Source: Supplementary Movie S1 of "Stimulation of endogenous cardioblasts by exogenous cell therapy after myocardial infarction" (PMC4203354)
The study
The authors look for progenitors of heart muscle cells in adult mice. In Myh6-MerCreMer/ZEG mice, 4OH-tamoxifen permanently switches cells with active αMHC (a heart muscle gene) promoter from lacZ to GFP. Mice had a heart attack (coronary artery tied) or sham surgery, then daily 4OH-tamoxifen. About ten days later hearts were digested and filtered to remove mature muscle cells, leaving small cells, some GFP-positive.

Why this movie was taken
It is part of the basic description of the small GFP-positive cells. The unsorted cell mix was plated on fibronectin-coated glass-bottom dishes in ordinary serum medium with bFGF, not cardiac differentiation medium, and filmed after 1 day. It is a single grey transmitted-light (bright field) view; GFP is not shown, so the frames do not mark which object is GFP-positive. The text does not say whether this cell came from an infarcted heart. There are 15 frames; the frame interval and scale are not given, and there is no printed clock or scale bar.

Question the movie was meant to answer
Does a GFP-positive cell show contractile activity on its own in culture or not?

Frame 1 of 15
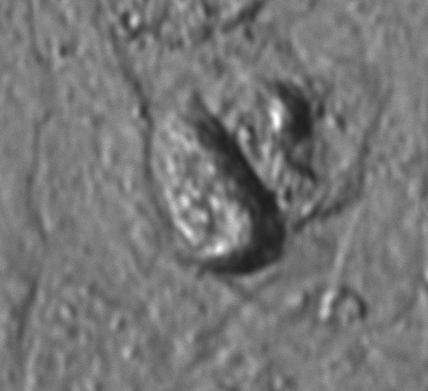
A mixed population of small heart cells has settled on fibronectin one day after isolation, and the question is whether one of them can beat unaided. GFP labelling records that a cell's αMHC promoter was active while 4OH-tamoxifen was present. αMHC is a motor protein of heart muscle, but promoter activity alone does not prove that a cell has built working sarcomeres. In known cardiomyocytes, depolarisation admits calcium, which triggers further release from the sarcoplasmic reticulum; calcium binding to troponin lets myosin pull on actin, and calcium re-uptake relaxes the cell. Beating without pacing would also require the cell to depolarise spontaneously or be driven by a neighbour. The medium here, serum with bFGF, does not deliberately push cardiac differentiation.

The most likely candidate is the thick, elongated cell with blunt lower end and granular cytoplasm, which has not flattened like its surroundings. A smaller raised cell lies against its flank, and thin, faint borders around both suggest well-spread cells, probably stromal. GFP is not shown, so the candidate's identity is inferred. No clear striations are resolved, though this view could miss them. One still cannot show whether the cell is relaxed, shortened or quiescent; repeated shortening and recovery, with neighbours moving less, would point to its own contraction.

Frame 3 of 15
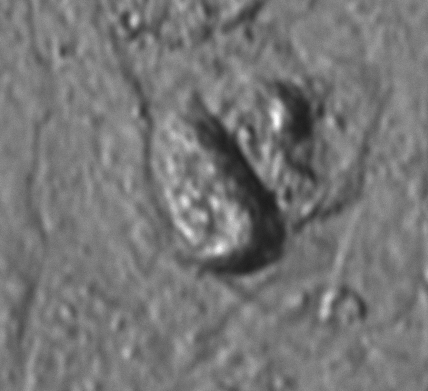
Neither the elongated candidate nor the smaller cell against its flank visibly shortens over these three frames: the candidate's blunt end, its edges and the granules inside it hold their places, and the thin borders of the spread cells around it stay put. The candidate is therefore either quiescent between beats or not contractile at all, and this stretch cannot separate the two. A steady outline makes a sustained, progressing contraction unlikely here, but a cell held at constant length, whether relaxed or in contracture, would look the same.

Because the frame interval is unknown, the pause cannot be turned into a beat rate. In isolated cardiomyocytes, a resting phase between spontaneous depolarisations is normal, with calcium low and few myosin heads bound to actin. The stillness does give a useful baseline: later displacement of the granules or the blunt end, followed by return to these positions, would be evidence of contraction.

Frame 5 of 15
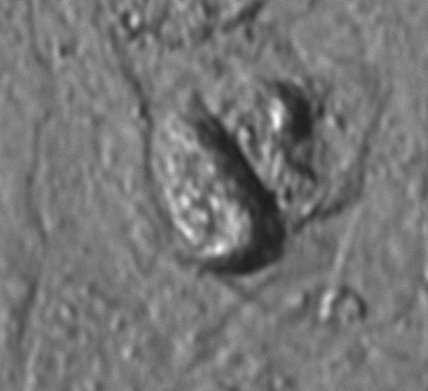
The candidate cell still does not shorten: from frame 3 to frame 5 its blunt end, its flanks and the granules inside it keep their positions, and the smaller cell against it is equally still. The spread cells around them also hold their borders, so nothing here suggests that a neighbour is tugging on the candidate, or that it is pulling on the fibronectin or on them with changing force.

The quiet stretch now covers five frames, a third of the recording, without settling the question. A cell with working sarcomeres but a slow or irregular pacemaker would look like this between beats, and so would a small cell whose αMHC promoter was active but which never assembled a contractile apparatus. Calcium and membrane voltage are not reported here, so electrical activity too weak to cause shortening cannot be excluded either.

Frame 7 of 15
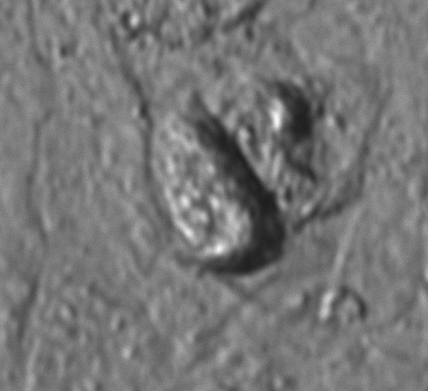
The candidate cell stays mechanically quiet through frame 7: its blunt end, both flanks and the granules inside it keep their places, and the smaller cell against it neither shortens nor gets pulled. Nearly half of the recording now passes without a visible contraction.

The stillness of the whole culture hints at the timescale. Spread stromal cells normally shuttle vesicles and ruffle their edges over tens of seconds to minutes, yet here the small granules and thin borders of the neighbouring cells also hold still. The frames are therefore probably closely spaced, perhaps a few seconds or less in all, and a quiet stretch of that length fits easily between the beats of a slow, unpaced cell. If the frames are instead far apart, a brief twitch could fall between them. Either way, the stillness is weak evidence against contractility, and no evidence yet for it.

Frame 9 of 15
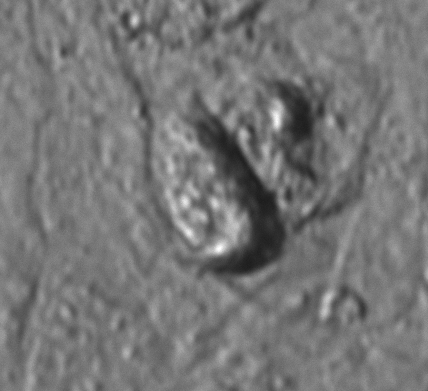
The elongated candidate contracts. It is still at rest in frame 8, but in frame 9 its two ends are drawn toward its middle and the granules inside shift with them, the first departure from the resting positions held since the start. The movement is small, an average shortening of about 0.5% along the long axis, and strongest in the blunt half, where the granules and the shaded flank move inward. The thin material just beyond the opposite end moves slightly, as if tugged. The main body of the smaller cell and the spread cells farther away stay put, so neither shift of the dish nor a pull from a neighbour explains it.

The likeliest cause is myosin pulling on actin after a rise in calcium, although calcium is not reported here. For comparison, paced adult mouse heart muscle cells shortened by about 3% in another study [PMC3776741]. The smaller value here could mean few or poorly aligned sarcomeres, resistance from adhesion to fibronectin, or a frame caught before or after the peak. The uneven movement could come from calcium release confined mainly to the blunt half, or from firmer anchorage of the other end. Whether the cell relaxes again must still be seen before this can be called a beat rather than a lasting contracture.

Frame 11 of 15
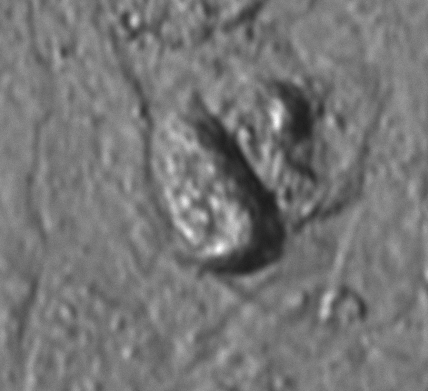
The candidate relaxes. By frame 10 its blunt end, flanks and granules are back at the positions they held before the contraction, and in frame 11 it is at rest again. Full recovery makes this a contraction and relaxation cycle, and argues against detachment, collapse or an irreversible contracture, which would leave the cell displaced. The smaller cell and the spread cells have not moved with it, so the cycle probably arose in the candidate itself.

In known cardiomyocytes such recovery means that calcium has been taken back into the sarcoplasmic reticulum or expelled, and that myosin has let go of actin. The whole beat fits between frames 8 and 10, so it is brief relative to the sampling, and the single displaced frame may have missed its peak. No pacing is described, so the trigger is probably internal. It could be a spontaneous depolarisation, or a calcium wave spreading from local release without one, as seen in calcium-loaded ventricular myocytes [PMC5852542]. The stronger movement in the blunt half would suit a local release, but it does not settle the matter. GFP is still needed to tie the beat to the αMHC lineage.

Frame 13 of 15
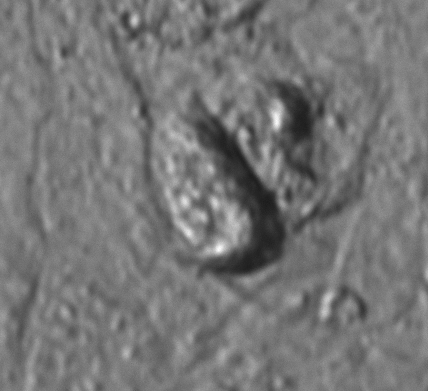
The candidate cell is at rest again from frame 12 to frame 13: its granules, blunt end and flanks keep their positions, and the smaller cell beside it is not pulled. A slight displacement in frame 12 is shared by the whole field, so it is not a second, weaker beat. One contraction has therefore been followed by a quiet stretch, with no regular rhythm yet.

Beating without pacing says something about what kind of muscle cell this might be. Healthy adult ventricular cardiomyocytes usually stay quiet unless paced, because a strong inward-rectifier potassium current holds their membrane near rest; immature heart muscle cells with little of that current tend to fire on their own [PMC10751953]. An unstable membrane in an immature or atypical muscle cell would suit an occasional beat, but so would calcium overload in a mature cell stressed by digestion. Combined voltage and calcium imaging would separate these possibilities.

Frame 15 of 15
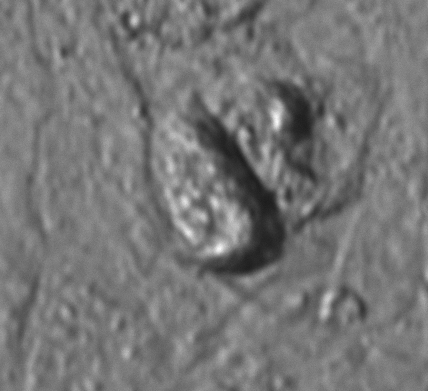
The candidate cell ends the recording at rest, without a second contraction: from frame 13 to frame 15 its blunt end, flanks and granules stay in register, the smaller cell is not pulled, and the spread neighbours keep their borders. Over the whole recording the cell has shown one brief, reversible contraction, caught in frame 9, with quiet stretches on both sides.

The cell can therefore shorten and relax, so it probably has some working contractile apparatus and a way to trigger it, and it is not simply a dead or inert cell. One beat cannot give a rate or show a rhythm, and further brief beats could have fallen between frames. Whether it is an immature muscle cell, a small or atypical mature one, or a stressed cell with unstable calcium remains open, and its GFP status is not visible. Sarcomere staining of the same GFP-identified cell, with calcium imaging and faster filming, would test this.

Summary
After digestion and filtering, small cells from adult mouse heart settled on fibronectin for a day. In the mice, 4OH-tamoxifen had marked any cell with an active αMHC promoter. That mark records promoter activity, not working muscle. In known cardiomyocytes, beating needs a depolarisation, a calcium rise, myosin pulling on actin in anchored sarcomeres, then calcium re-uptake and relaxation.

The likeliest candidate is a thick, elongated, granular cell with a smaller raised cell at its flank and thin, spread cells, probably stromal, around it. From frame 1 to frame 8 it is at rest. In frame 9 its ends are drawn toward its middle and its granules shift, an average shortening of about 0.5% of its length, strongest in the blunt half. By frame 10 it has returned to its resting position, and it stays there to frame 15. The main body of the smaller cell and the spread cells farther away do not move with it. This is one brief cycle of contraction and relaxation, probably started within the candidate. Real times are unknown.

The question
Yes, for the cell in view: it contracts once without any described pacing, in frame 9, and recovers fully by frame 10, while its neighbours hold still. That supports spontaneous contractile activity, although the movement is small and appears in a single frame. The movie does not show that the contracting cell is GFP-positive; a matched fluorescence image would be needed. One beat gives no rate or rhythm, and the frame interval is unknown, so other brief beats could have been missed and the full size of this one may not have been sampled. Calcium and voltage are not reported, so the trigger is inferred.

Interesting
First, the contraction is uneven: the blunt half moves most. Calcium release could be confined mainly to that half, sarcomeres could be denser there, or the other end could be held more firmly by fibronectin. I am confident of the unevenness in the image, though differences in contrast along the cell may exaggerate it, and unsure of its cause. Fast calcium imaging, α-actinin staining and traction-force measurement would separate these.

Second, a cell from a preparation cleared of mature muscle cells beats without pacing, which healthy adult ventricular cardiomyocytes seldom do. It could be an immature muscle cell, a stressed small cardiomyocyte that passed the filter, or one of the spontaneously beating, atypically shaped cardiomyocytes that others have found in the cardiomyocyte-removed fraction of adult mouse ventricles, which do not carry stem cell markers [PMC9313223]. The beat is clear, but the origin is not. Voltage recording, troponin and stem cell marker staining, and pulse labelling that separates older from newly αMHC-active cells would help.

Third, the smaller raised cell lies directly against the candidate, yet its main body does not visibly move during the beat. The two could touch without strong junctions, or the force could be too weak to move it. I am fairly sure of the lack of visible movement, but not of the state of the junctions. N-cadherin and connexin-43 staining and dye transfer would test this.

